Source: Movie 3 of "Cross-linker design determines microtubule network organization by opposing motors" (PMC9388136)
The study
The authors mix purified tubulin with two human mitotic motors, in a cell-free assay, and test how the motors, alone or together, arrange microtubules. KIF11 (kinesin-5) walks to microtubule plus ends and has motor domains at both ends of the molecule. HSET (kinesin-14) walks to minus ends and has motor domains at one end and diffusible microtubule-binding tails at the other. Docetaxel makes microtubules nucleate in solution and keeps them stable.

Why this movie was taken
It varies HSET while tubulin (35 µM, porcine brain) and KIF11-mGFP (5 nM) stay fixed. Four panels, mCherry-HSET: top left 0 nM, top right 5 nM, bottom left 40 nM, bottom right 100 nM. Greyscale appears to be the microtubule channel (a fraction of the tubulin carries the dye CF640R); motor fluorescence does not seem to be shown. Spinning-disk confocal slices at the midplane of a flow chamber about 80 µm thick, 33 °C, one image per minute, clock 0 to 60 min. Imaging began 3 to 4 min after warming; whether the clock counts from warming is not stated. Scale bars 150 µm.

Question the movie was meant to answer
How does the amount of HSET affect the arrangement and movement of microtubules over an hour when KIF11 is held constant?

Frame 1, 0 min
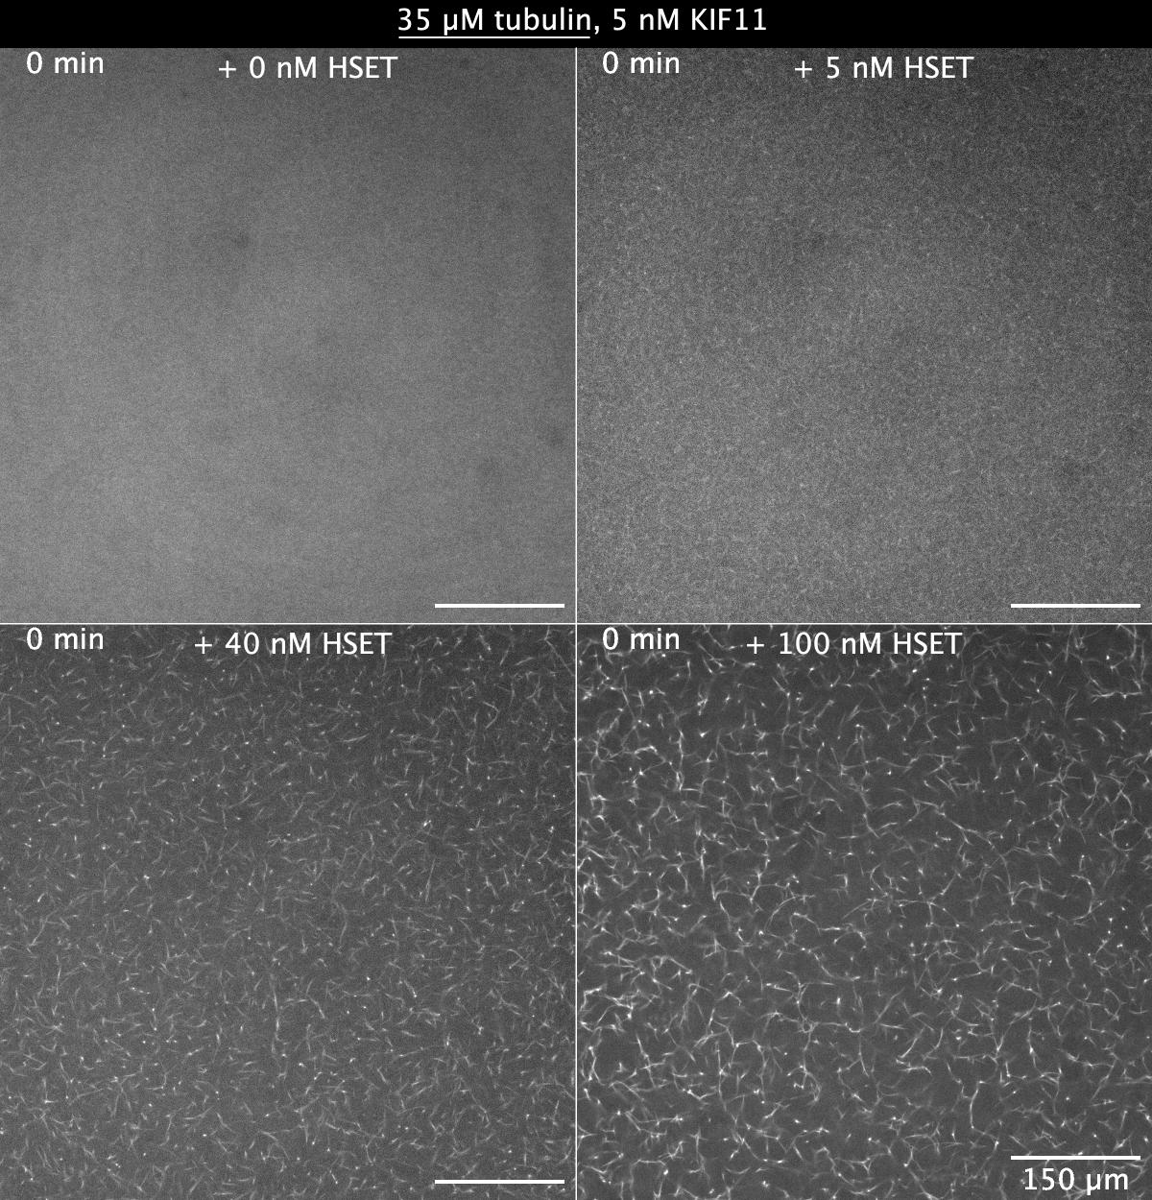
Purified tubulin, held together by docetaxel, is polymerising into stable microtubules that two spindle motors can crosslink and slide. KIF11 binds two microtubules with motor domains at both ends and walks to their plus ends, so it pushes antiparallel microtubules apart. HSET walks toward minus ends while its diffusible tails hold a neighbouring microtubule; in other assays it bundles microtubules and gathers their minus ends into asters. With KIF11 fixed at 5 nM, the titration asks when HSET begins to set the architecture: dispersed filaments, extending bundles, a contracting network or asters.

Microtubule organisation already rises with HSET a few minutes after warming. Without HSET, the tubulin signal is an even haze, so any filaments are too short, thin or dense to resolve. At 5 nM a fine grain suggests the first small bundles. At 40 nM microtubules have gathered into separate, randomly oriented bundles, roughly 10–30 µm long. At 100 nM the bundles are longer and brighter, and many meet at branch points, leaving depleted gaps between them. HSET probably zips neighbouring microtubules together as they form, though it may also promote their assembly. The bright spots could be early minus-end foci or bundles seen end-on; one frame cannot show polarity or movement.

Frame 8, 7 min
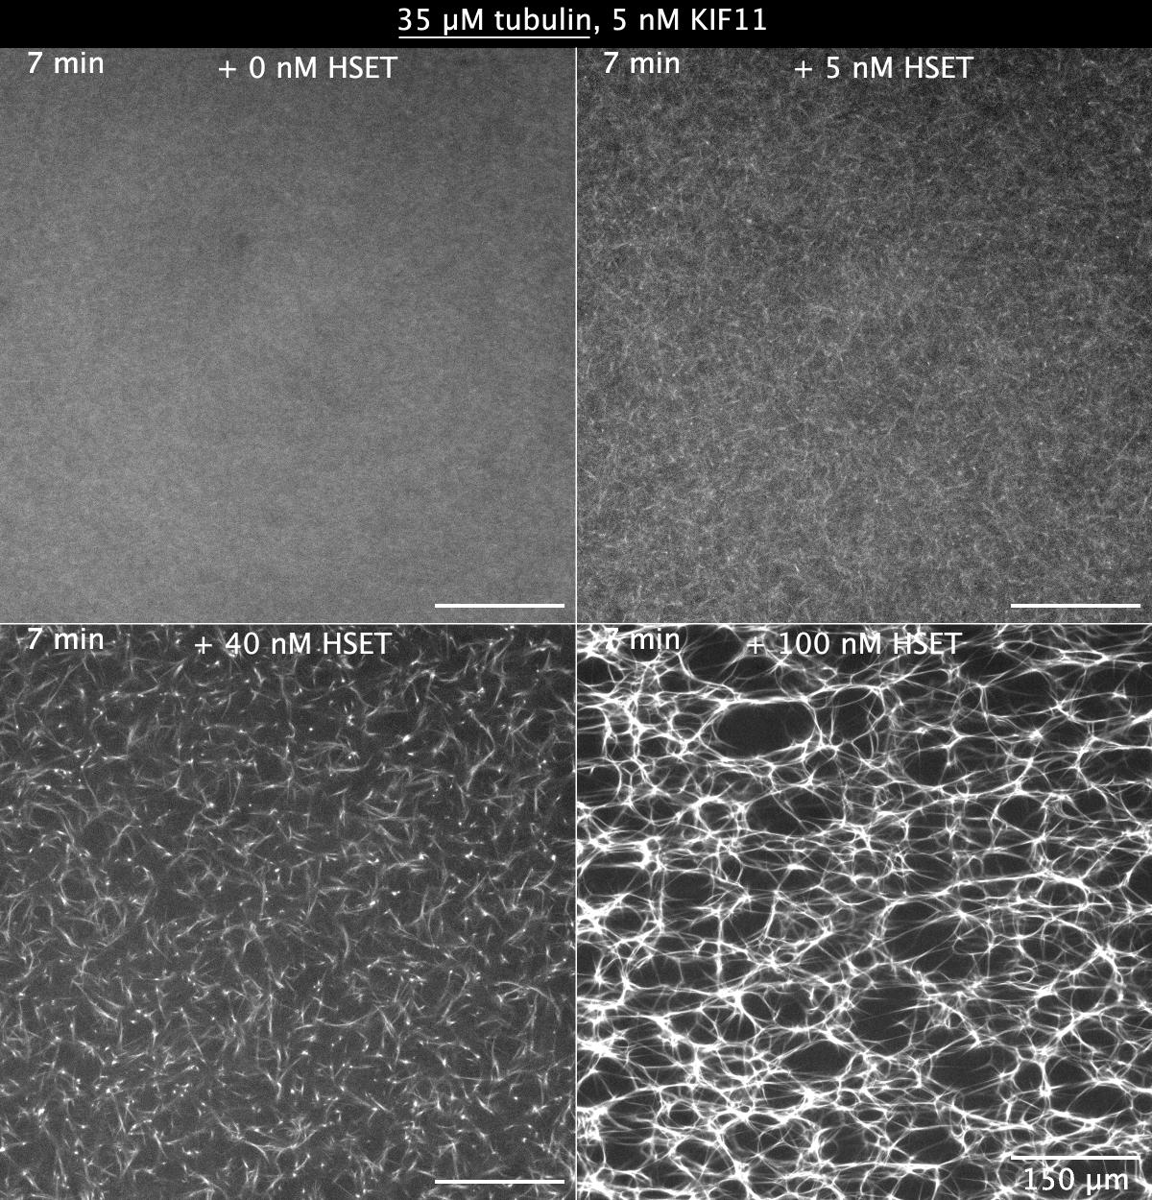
At 100 nM HSET, the crosslinked microtubules pass from separate branched bundles to one connected network that probably carries tension. Bundles mostly lengthen and join during the first 2 min; by 4 min they enclose open meshes, which then widen quickly, one reaching about 110 µm across. The material is already moving along one axis from the first minute, on average by 10-20 µm per minute, and one half of the field outruns the other. It therefore stretches about 4% per minute at first and 8% by 7 min, while strands thicken, straighten and align along the same axis. From 4 min the meshes also shift sideways together by 15-20 µm per minute. Flow could carry them sideways, but contracting regions beyond the field are a likelier cause of the stretch, because the other chambers drift early by 10 µm per minute or less with hardly any stretch along this axis.

At 40 nM, bundles grow brighter and draw tubulin from the background, but stay in largely separate, fanning clusters, probably too weakly connected to pull over long distances. At 5 nM, fine threads now resolve. Without HSET, the haze gains only a faint grain and drifts nearly as a whole, so 5 nM KIF11 alone has not built visible bundles.

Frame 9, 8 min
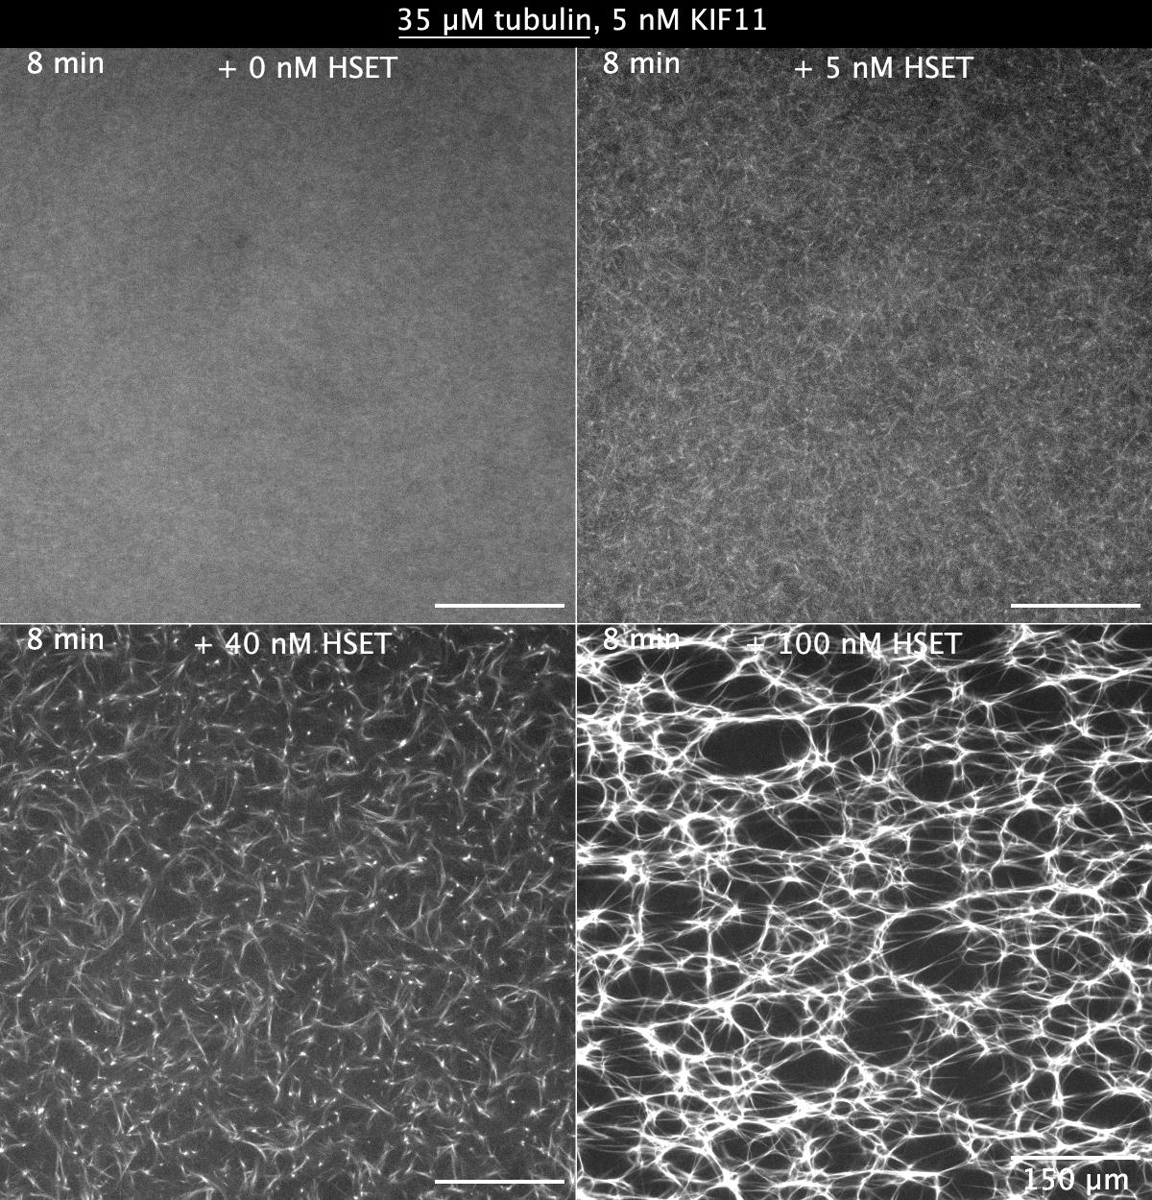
At 100 nM HSET, the connected network keeps stretching along its bundle axis, and its two sides now move in opposite directions. One side still travels about 10 µm the way it came, while the other moves 12-13 µm the opposite way, so junctions on opposite sides of the field separate by about 30 µm in one minute, a stretch of about 7%. Across that axis, upper meshes travel 16-20 µm toward lower ones that move 12-13 µm, so the network narrows slightly. The largest mesh lengthens from about 110 to 122 µm, and fine strands across the gaps lie mostly along the stretch. Uniform drift cannot explain unequal, diverging motion. Probably contracting regions beyond the field pull on this part from both sides, which the straight strands favour, but KIF11 and HSET sliding antiparallel microtubules within the bundles could also extend it, and non-uniform flow remains possible.

At 40 nM, bundles keep their separate, fanning layout and share only a slow drift of 2-3 µm per minute. The 5 nM threads and HSET-free haze are essentially unchanged, so large-scale motion is still confined to the highest HSET dose.

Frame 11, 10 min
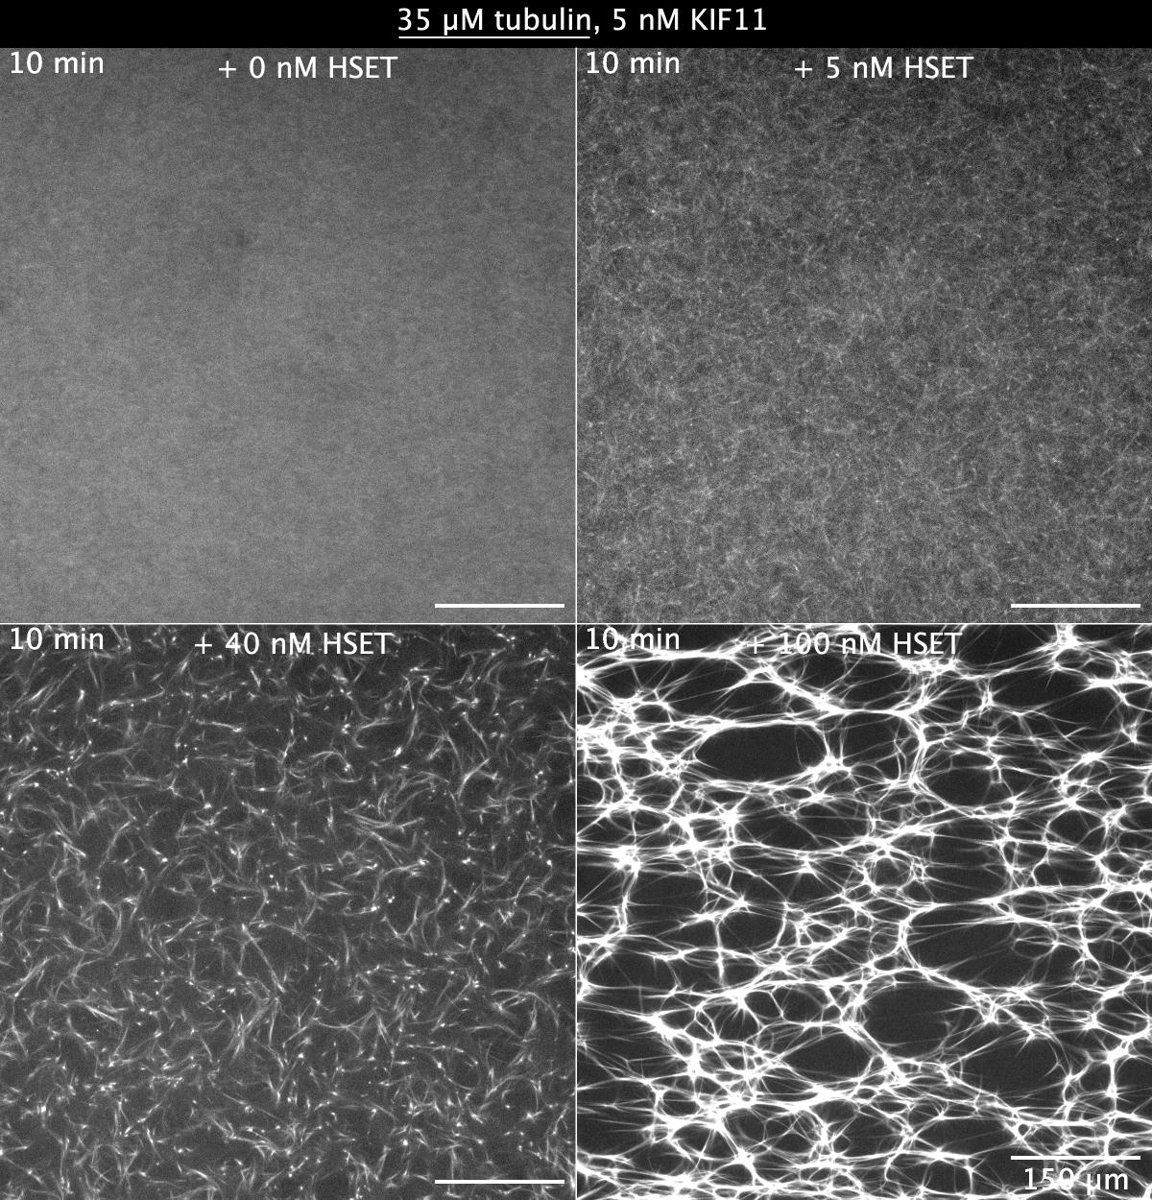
At 100 nM HSET, the network keeps stretching along its bundle axis by about 6-7% per minute while narrowing across it, and it coarsens as it does so. Its earlier direction of travel is now reversed: nearly the whole field has begun to move toward one end of the axis, the leading side fastest. The large upper mesh lengthens from about 122 to 146 µm at nearly constant width: its trailing end hardly moves while its leading end travels about 20 µm. Upper meshes still shift slightly toward the middle of the field, but lower ones now move the opposite way, so the two groups converge by roughly 15 µm. Opposed motion makes simple drift even less likely, although pulling from beyond the field and sliding within bundles would still look alike.

Small meshes become fewer, and thicker bundles meet at dense junctions with fine strands radiating from them. Motors probably zip neighbouring bundles together and draw microtubules into these nodes; HSET-gathered minus ends are one possibility, but polarity is not visible.

At 40 nM, bundles slowly rearrange in place: they shift against one another by about 2-3 µm per minute and a few gather into fans, so motors act locally without moving the whole field. The two lower doses keep their arrangement.

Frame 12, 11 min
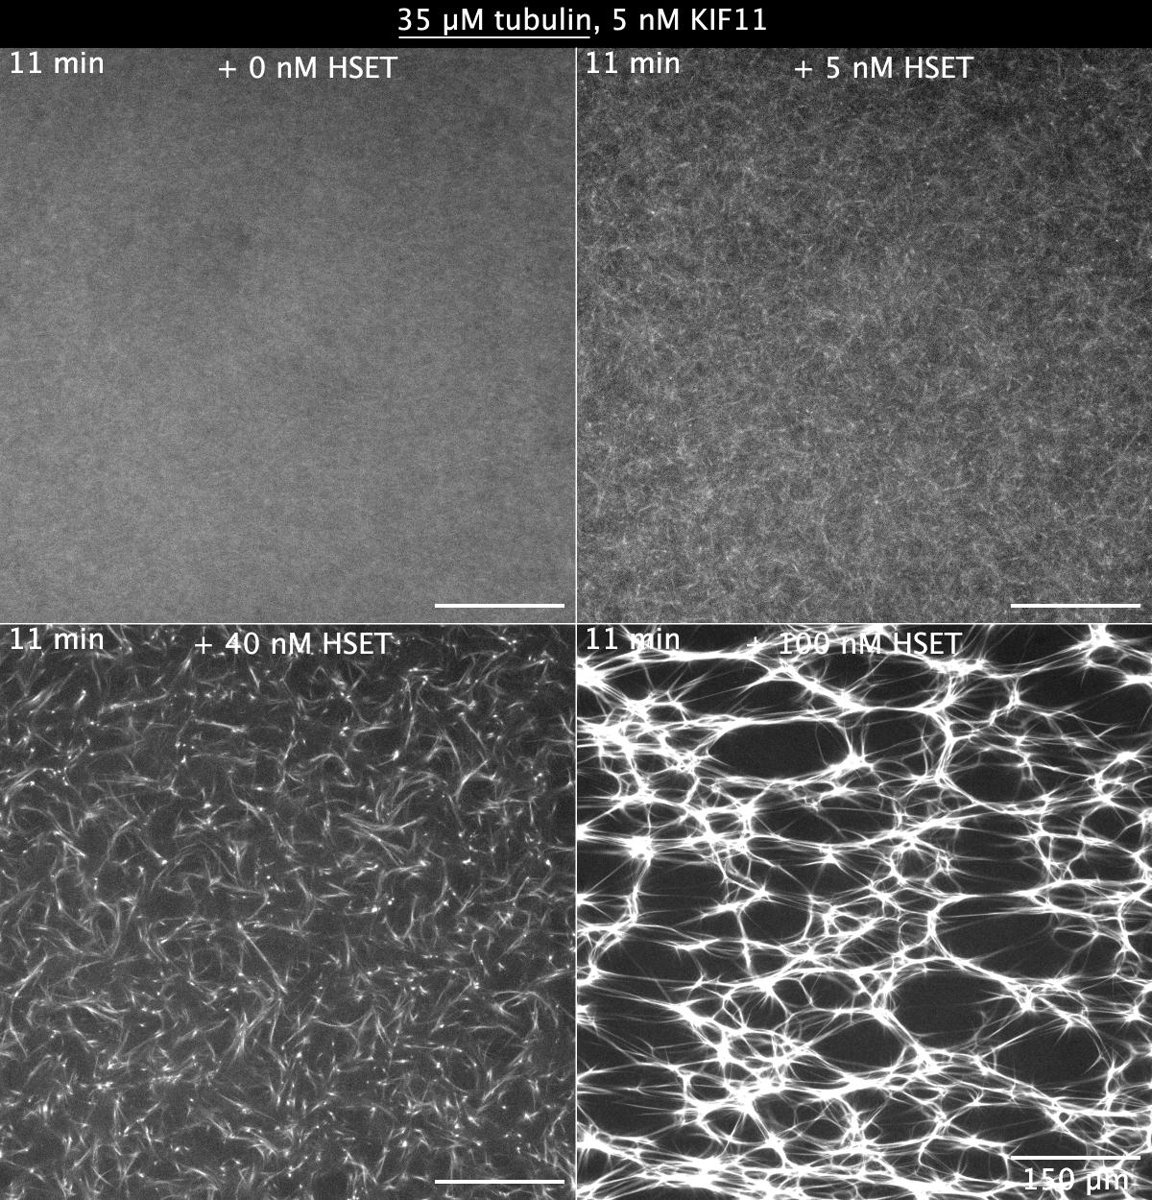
At 100 nM HSET, the network is now carried as a whole along its bundle axis while it keeps stretching. Every traceable junction moves the same way, but unevenly: about 20 µm in a minute on the trailing side and 35-40 µm on the leading side, a stretch of roughly 4-5%. Lower junctions also rise by about 12 µm while the upper ones shift 3-6 µm, so narrowing continues. The large upper mesh, whose trailing end was nearly still before, now moves at both ends and lengthens by about 8%.

These speeds, about 0.3-0.7 µm/s, far exceed the roughly 0.03 µm/s at which KIF11 slides antiparallel microtubules [PMC10987665] or the 0.15 µm/s of processive HSET-tubulin clusters [PMC6037785]. Sliding steps probably add up along many connected bundles, drawing this region toward a contracting mass outside the field; extension from the trailing side or added flow could look similar. The main meshes keep their neighbours, so crosslinks are holding under load.

At 40 nM, bundles shift against one another by only a few micrometres, gradually sharpening local fans. At the lower doses, architecture is essentially unchanged.

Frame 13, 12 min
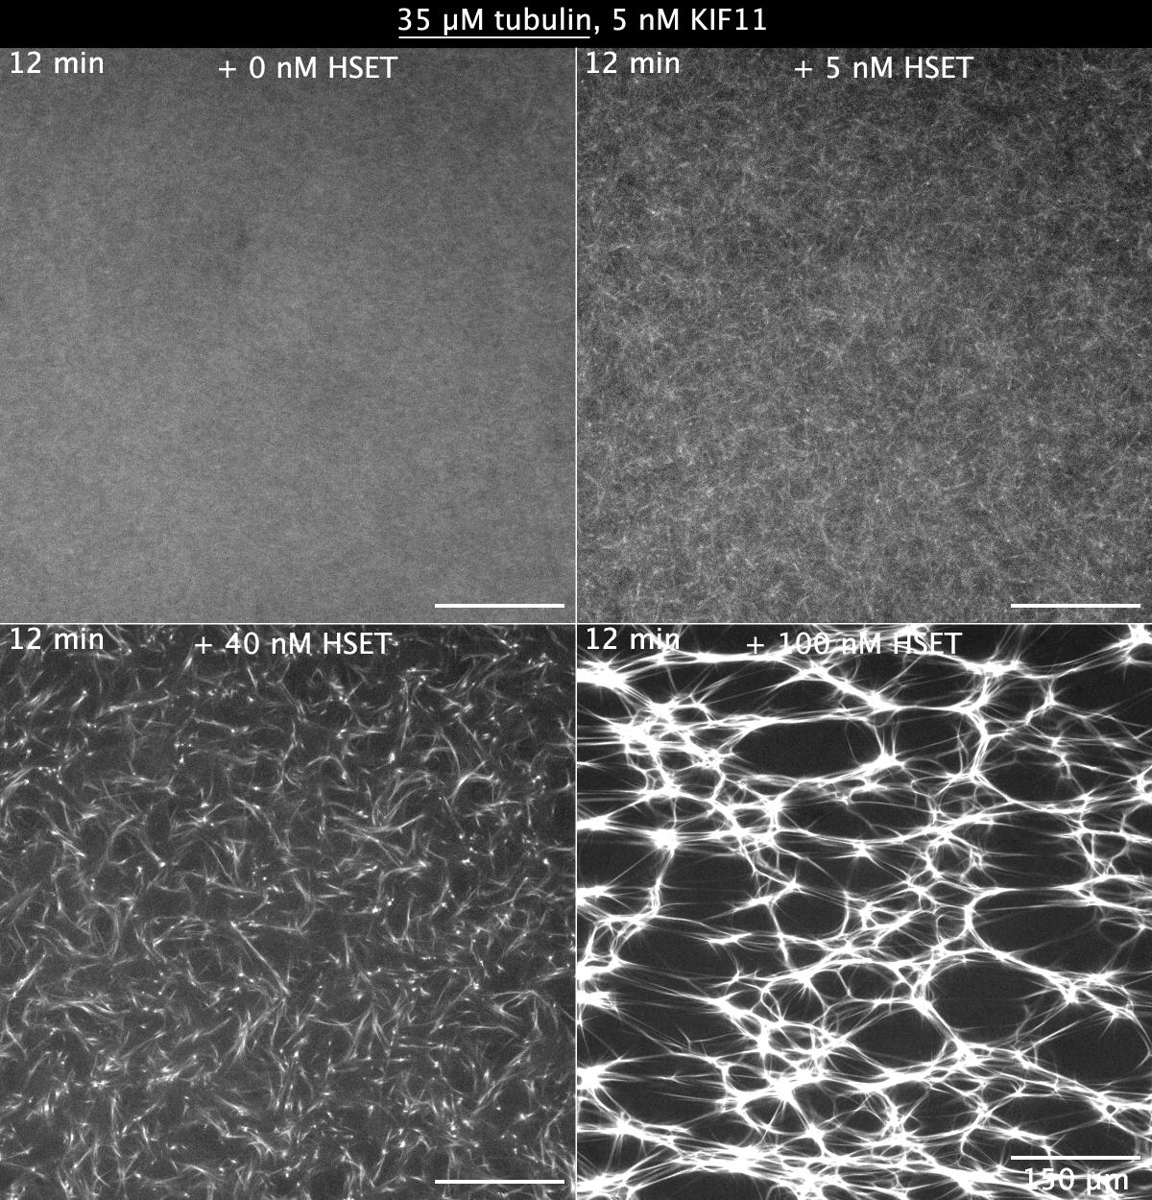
At 100 nM HSET, the network keeps moving and stretching along its bundle axis, about a quarter faster than before, and now visibly shears. Upper junctions travel about 28-31 µm on the trailing side and about 40 µm on the leading side, while lower junctions move about 44-48 µm, many of them rising by around 10 µm. Stretch averaged over the field is down to about 3%, though the large upper mesh still lengthens by about 5%.

Strain therefore concentrates at the lower trailing edge, where a cluster pulls ahead of its slower neighbours and the dark gap between them widens. Straight, fine strands still span it, so the crosslinked bundles probably yield by microtubules sliding past one another rather than by snapping; no main strand visibly breaks. Uneven connectivity would explain why some regions follow the pull more readily, though a shearing flow could contribute.

At 40 nM, neighbouring bundles keep sliding and bending against one another by up to about 4 µm per minute and are slowly aligning into fans, but they show no shared, fast motion. The lower doses look unchanged.

